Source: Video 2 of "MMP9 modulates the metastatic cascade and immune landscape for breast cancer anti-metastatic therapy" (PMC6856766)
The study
The authors use MMTV-PyMT mice, which develop mammary tumours, to study lung metastasis. They test SDS3, a monoclonal antibody against the activated forms of the matrix-degrading enzymes MMP2 and MMP9.

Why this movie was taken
It is part of the work on where SDS3 goes in the body; a companion movie shows primary tumour. This one is confocal time-lapse of metastatic lung from an MMTV-PyMT; ACTB-ECFP mouse, 24 h after injection of fluorescently labelled SDS3. The paper's lung imaging method uses excised, agarose-inflated lungs. Red is SDS3. The caption does not define the other colours: blue is probably ECFP, driven by the beta-actin promoter; green may be c-fms-EGFP myeloid cells or injected GFP-labelled VO-PyMT tumour cells, and this is unsure. Single panel. The printed clock runs from 0:00:00 to 1:31:14 over 47 frames, so about 2 min apart if evenly spaced. Scale bar 100 µm.

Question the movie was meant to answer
How is the labelled SDS3 distributed in a lung containing metastases, and does that change over the recording?

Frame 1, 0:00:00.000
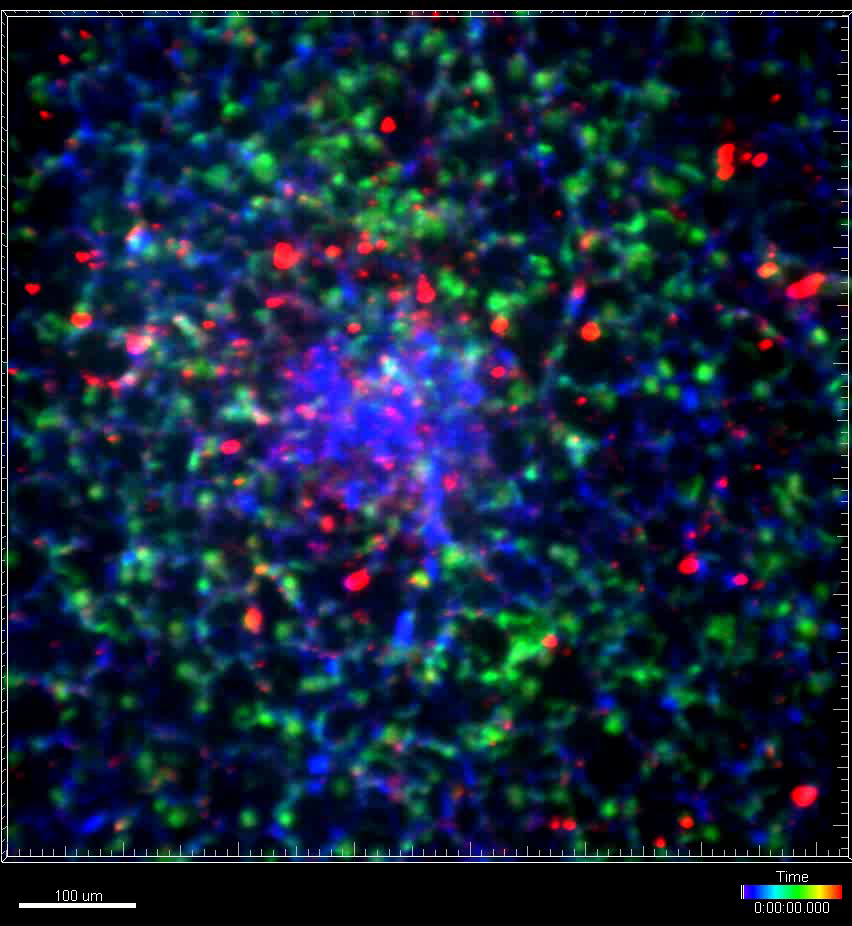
A metastasis sits in gas-exchange tissue, and the antibody has already had 24 hours to reach it. Lung is normally a foam of air sacs separated by thin, capillary-filled walls patrolled by macrophages, monocytes and neutrophils. Here the dark rounded gaps, a few tens of micrometres wide, are probably alveoli held open by agarose, with dimmer ECFP and the third label tracing the walls between them. The dense ECFP-bright mass, nearly 200 µm across, is probably the metastasis, its packed cells replacing the airspaces. Third-label cells are little denser inside it than just outside, so they are probably not its main tumour cells.

MMP9, released by myeloid and tumour cells, is cut into an active form that degrades matrix; SDS3 recognises active MMP9 and MMP2. SDS3 is brightest in compact spots, many about 10–20 µm, the size of cells, but a dimmer haze also fills the metastasis and fades outside it. Distant tissue of similar ECFP brightness has far less haze, so ECFP spill alone does not explain it; matrix-bound antibody could, but so could tumour autofluorescence or unfocused spots. Large spots are several times denser within 30 µm of the metastasis margin than 100–250 µm away, though some lie scattered through distant lung. Cell-bound enzyme could explain the spots, as could macrophages engulfing the antibody; position alone cannot separate them.

If the lung is excised, blood flow no longer delivers antibody, so the movie tests whether SDS3 stays put or moves with its carrier cells.

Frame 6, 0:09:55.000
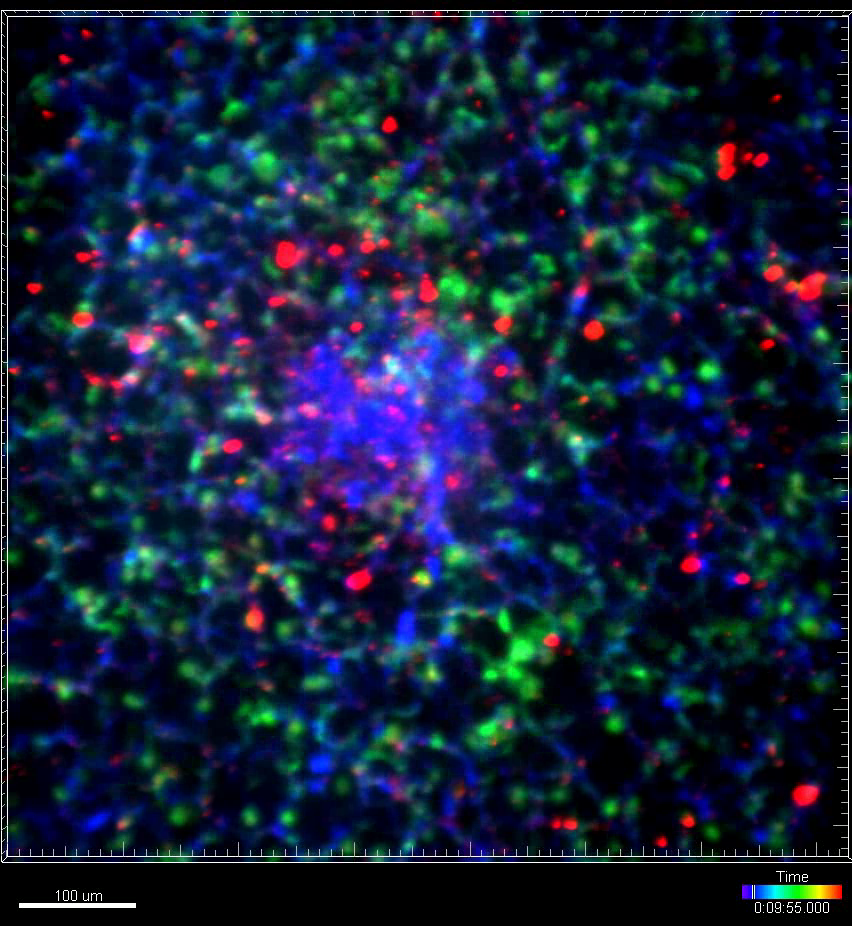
SDS3 stays almost entirely where it was, so over ten minutes the antibody behaves as a retained deposit, not a freely diffusing pool. Nearly all the large spots along the metastasis margin and in distant lung keep their positions, sizes and brightness, apart from a shift of about 2 µm shared by the whole tissue. Binding to anchored enzyme or storage inside sedentary phagocytes would both explain this.

The cells carrying the third label are more active. Beside an airspace below the metastasis, a cluster reshapes, and an elongated profile lengthens along the wall at its corner; this could be an arm of the cluster or a separate cell crawling past. Such quick remodelling fits patrolling myeloid cells, though motile tumour cells or small focus changes remain possible.

One SDS3 group, at the edge of the field, also changes: between about 4 and 8 minutes a small extra lobe appears between its two bodies, with third-label signal at the junction. A few carriers are therefore probably active cells, although material entering the imaged depth would look alike. The ECFP-bright metastasis shows no clear growth or spread, as expected over so short a time.

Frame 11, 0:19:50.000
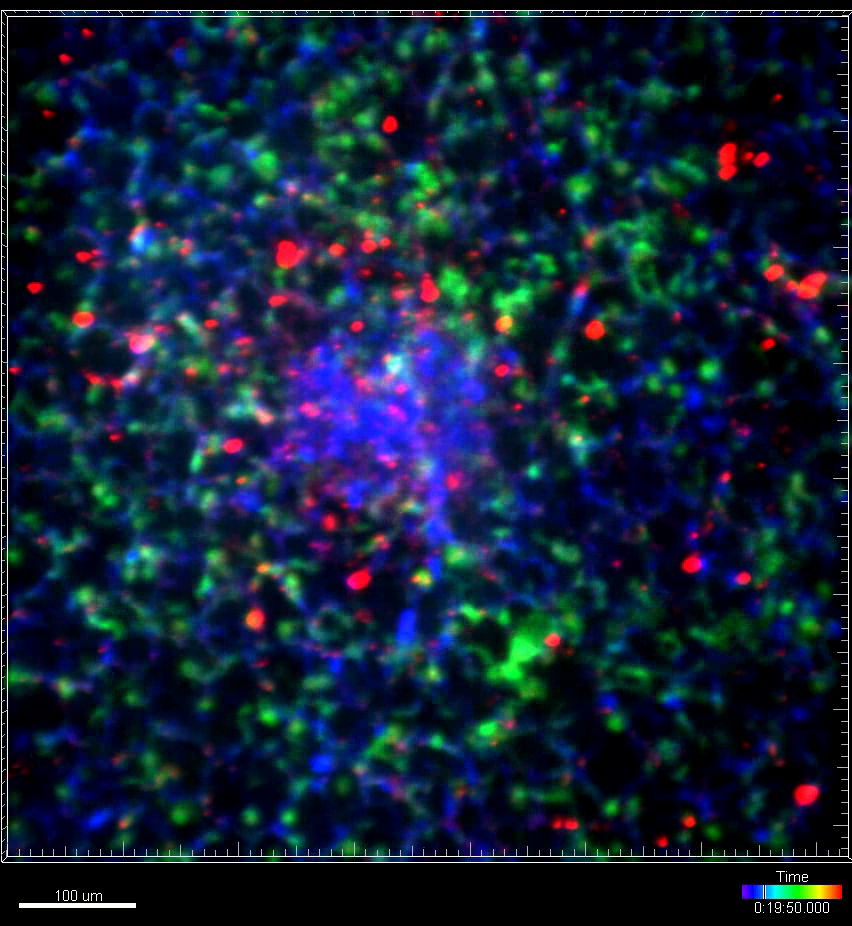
Third-label cells are now coming into apparent contact with an SDS3 deposit that does not move. At the metastasis margin, on the side facing a brightly labelled neighbouring cell group, one rounded, cell-sized SDS3 deposit goes from slight edge overlap to strong overlap with the third label. The change builds from about 12 to 18 minutes and then holds, while the deposit keeps its place and size, so a cell or its protrusion probably spread onto it. If these are c-fms-EGFP myeloid cells, this could be probing or the start of engulfment, but a cell passing above or below would look similar.

The cluster beside the airspace below the metastasis consolidates into a compact hourglass, taking in a small patch that was separate beside it. The elongated wall profile at its corner shortens, so that extension was transient. The SDS3 spot touching the cluster stays still. Almost all other SDS3 stays put, which further supports anchored or stored antibody, even where surrounding cells are remodelling.

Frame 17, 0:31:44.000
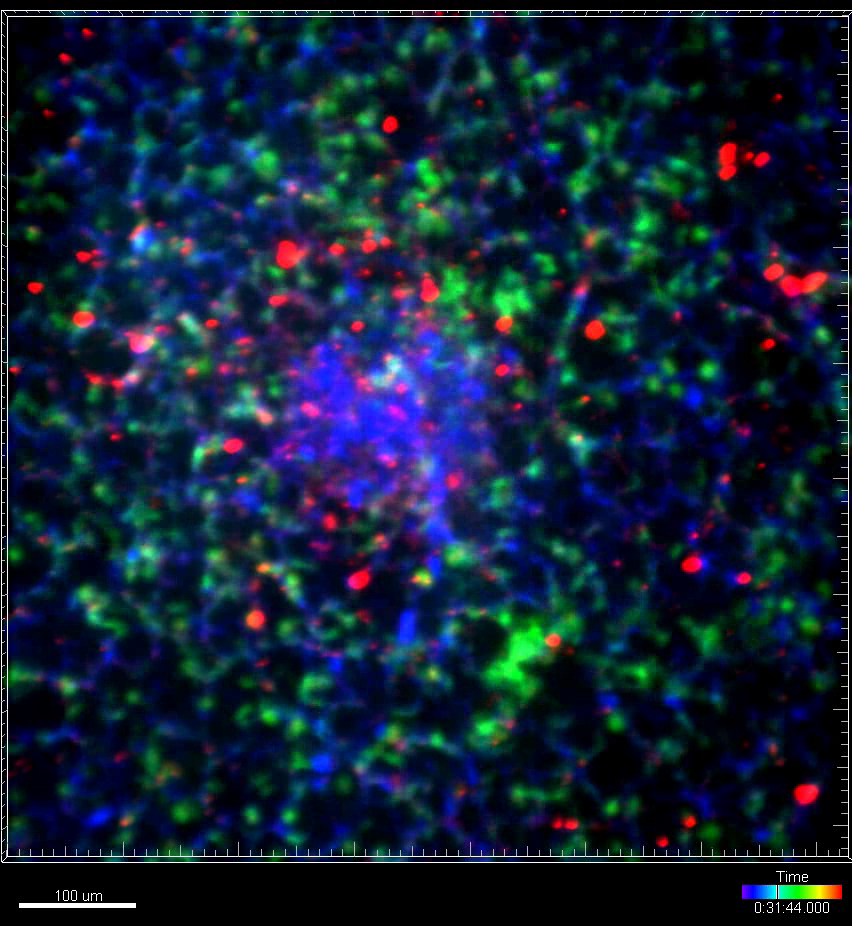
The apparent contact between third-label cells and the SDS3 deposit at the metastasis margin is reversible. Overlap on that spot fades over several minutes and is mostly gone by about 30 minutes, while the SDS3 keeps its place and size and the neighbouring cell group stays beside it. If this was real contact, a process probably touched the deposit and withdrew. That weakens the earlier idea of engulfment starting, since an engulfing cell should keep its cargo, though a cell passing above or below still fits.

The SDS3 group at the far right edge also loses its overlap and lengthens into a chain of joined lobes. This deposit is therefore being deformed, perhaps inside or attached to a cell that is changing shape, but it has not left its site.

Beside the airspace below the metastasis, the third-label cluster broadens toward its stationary SDS3 spot. Nearly all other deposits hold still, so local cell activity is not redistributing the antibody.

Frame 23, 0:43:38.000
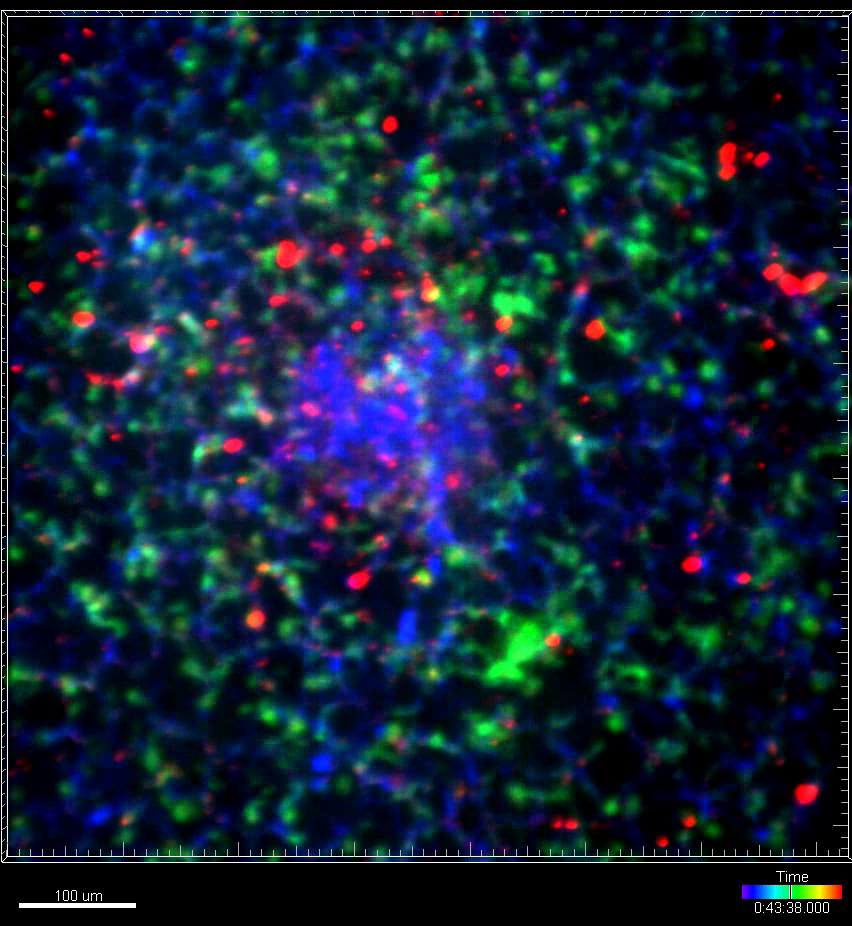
A third-label cell now spreads onto a second margin deposit that also does not move. From about 40 minutes, a teardrop-shaped SDS3 deposit, roughly 70 µm along the margin from the rounded one met earlier, gains strong overlap on the side facing its own neighbouring third-label group, mostly over its lower half. That group becomes dimmer and patchier, so one of its cells probably spread onto the antibody. The rounded deposit regains a more modest overlap at the same time, so contact there may be intermittent, though cells at another depth could produce both changes.

Beside an airspace farther from the mass, a third-label profile slides against a cell-sized SDS3 spot at about 34–38 minutes. By 43 minutes a process bridges that spot and a third-label body that was already parked nearly 30 µm away. Either a cell is crossing to join its neighbour, or the neighbour is reaching over.

Near the margin on the opposite flank, another third-label cell spreads beside the largest deposit there and touches it by 43 minutes; it carries faint SDS3 signal of its own.

The lower cluster draws out into a slanted band beside its stationary SDS3 spot. In the chain at the field edge, the link to the end lobe fills in.

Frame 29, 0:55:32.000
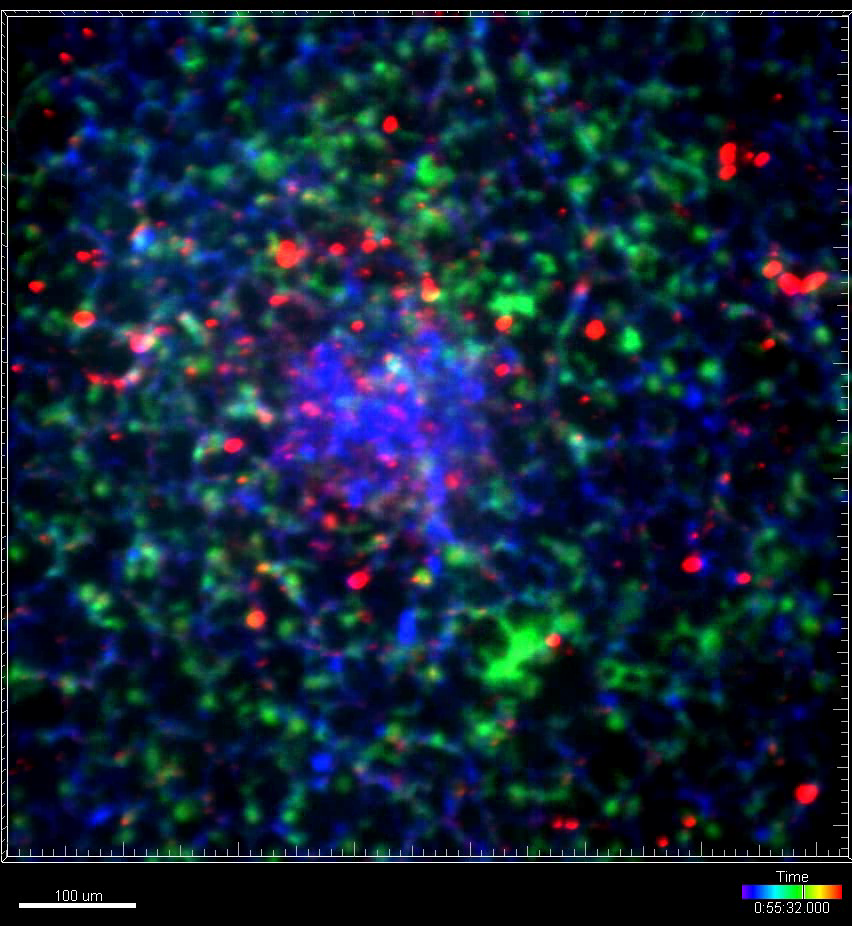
A third-label cell is drawing itself tightly against a large SDS3 deposit near the metastasis margin. After touching the deposit at about 43 minutes, the spread cell contracts into a compact body on its edge, and SDS3 signal within the cell becomes concentrated rather than faint and diffuse. By 55 minutes it stretches along the deposit's edge, as a crawling cell does when it sets off. It already held some SDS3 before contact, so fresh uptake from the deposit is not shown, and overlap in depth remains possible.

Beside the airspace farther from the mass, the process touching the SDS3 spot withdraws by about 49 minutes, and the third-label body about 30 µm away becomes brighter and more compact. The spot stays in place and loses its overlap. Because that body was there beforehand, this is either a neighbour retracting an arm or a second cell joining it; in both cases contact ends without visible bulk transfer.

The teardrop-shaped margin deposit keeps strong overlap on its lower side throughout, so this encounter is more sustained than a brief probe. The lower cluster becomes branched, with an arm along the airspace wall, while its SDS3 spot stays fixed. In the edge chain, the end lobe is fully joined until about 51 minutes, then its link narrows.

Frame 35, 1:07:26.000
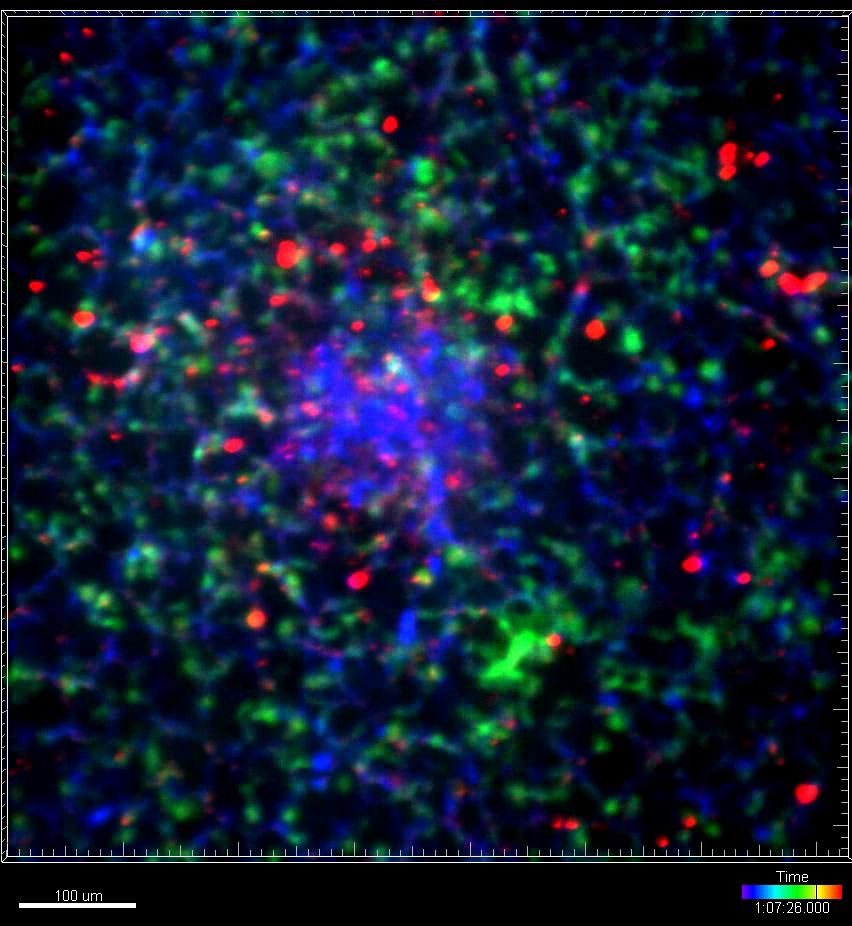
A third-label cell leaves a large deposit near the metastasis margin and carries SDS3 with it. Between about 57 and 61 minutes the cell moves off, with a compact SDS3 spot about 7–8 µm across at its rear; the spot travels from 15 to 24 µm from the deposit's centre, roughly 2 µm per minute, then slows and reaches 29 µm by 67 minutes. The parent deposit stays in place at its former size. A spot moving with a motile cell is most simply antibody inside or attached to it, perhaps in an endosome or phagosome. The cell held diffuse SDS3 before contact, so the cargo may have arrived with it.

Elsewhere, third-label cells rearrange without moving antibody. The bright group above the rounded margin deposit spreads sideways toward the teardrop-shaped deposit, and patches between them condense. Overlap on the teardrop deposit has lasted nearly 30 minutes, which favours a stable attachment or partial uptake.

Below the metastasis, the branched cluster narrows somewhat and its wall arm becomes fainter, its end still against the stationary SDS3 spot.

In the edge chain, the end lobe pulls slightly away and a gap opens at its link. An SDS3-loaded cell or fragment may be detaching, but a connection outside the imaged depth could remain.

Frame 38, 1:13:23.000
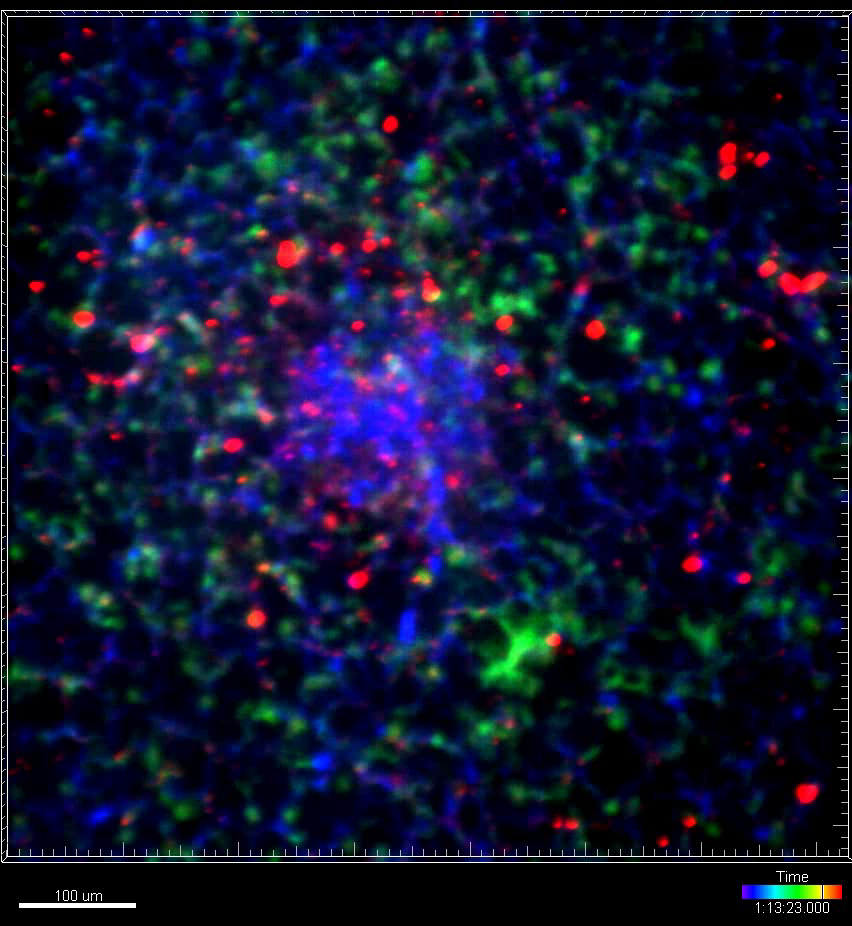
The third-label cell carrying SDS3 stops travelling but keeps its cargo. Its antibody spot stays about 29–30 µm from the deposit it left, while the cell body stretches and swings around it, so carrier and antibody remain together after migration pauses.

At about 1:09 third-label signal falls abruptly across the whole field, by about a quarter between consecutive frames, while SDS3 and ECFP hardly change. Cells cannot all dim together this suddenly, so a change in how this label was recorded or displayed is likelier than a biological response, and thinning of its cells must be read cautiously. The cluster below the metastasis looks narrower and its fine wall arm stands out more clearly, but lower background would also sharpen it; its end still rests against the unmoved SDS3 spot.

The teardrop-shaped margin deposit keeps third-label overlap on its lower side, now for over 30 minutes, so a stable association remains likely. Overlap on the rounded deposit weakens, partly from the general dimming, as a thin third-label extension reaches around its side.

In the edge chain, the gap beside the end lobe persists and the other two lobes stay joined. Complete separation is unproven, and other SDS3 deposits hold still.

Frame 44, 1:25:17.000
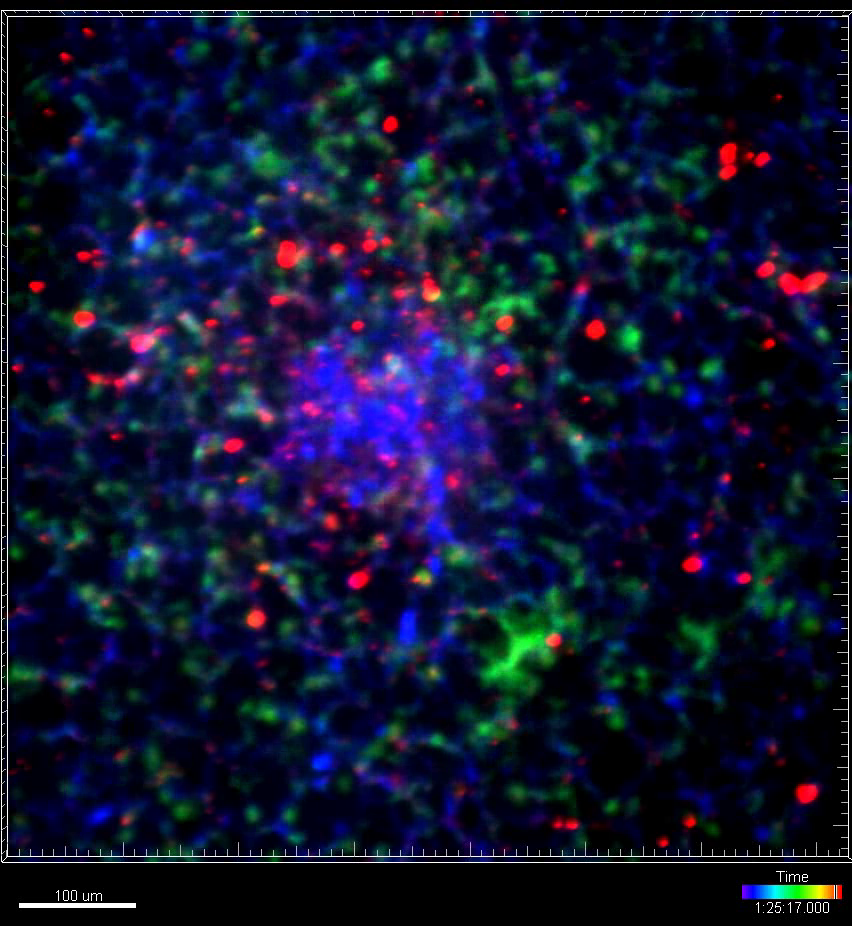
The third-label group at the metastasis margin reorganises around the rounded SDS3 deposit while the antibody stays fixed. Its patchy body thins into a curved band, and mainly after about 1:17–1:19 third-label signal extends around the side of that deposit facing the metastasis. The cells are probably spreading or sending protrusions along the margin; if they are myeloid, this would fit local sampling, but contact in depth and uptake are unproven. The teardrop-shaped deposit keeps overlap on its lower side, now for about 45 minutes, supporting a lasting association.

The cell that left the largest margin deposit creeps on slowly with its SDS3 spot, now about 34 µm from the deposit's centre. Cell and spot still move as a unit, which strengthens the case that this antibody is inside or attached to the cell.

The third-label body beside the farther airspace becomes rounder and stays parked. The cluster below the metastasis largely holds its branched shape, a quieter phase after repeated remodelling.

In the edge chain, the end lobe stays separated from the other two, which remain joined. This supports partial detachment but not escape. Other SDS3 deposits remain in place, as expected for anchored or stored antibody.

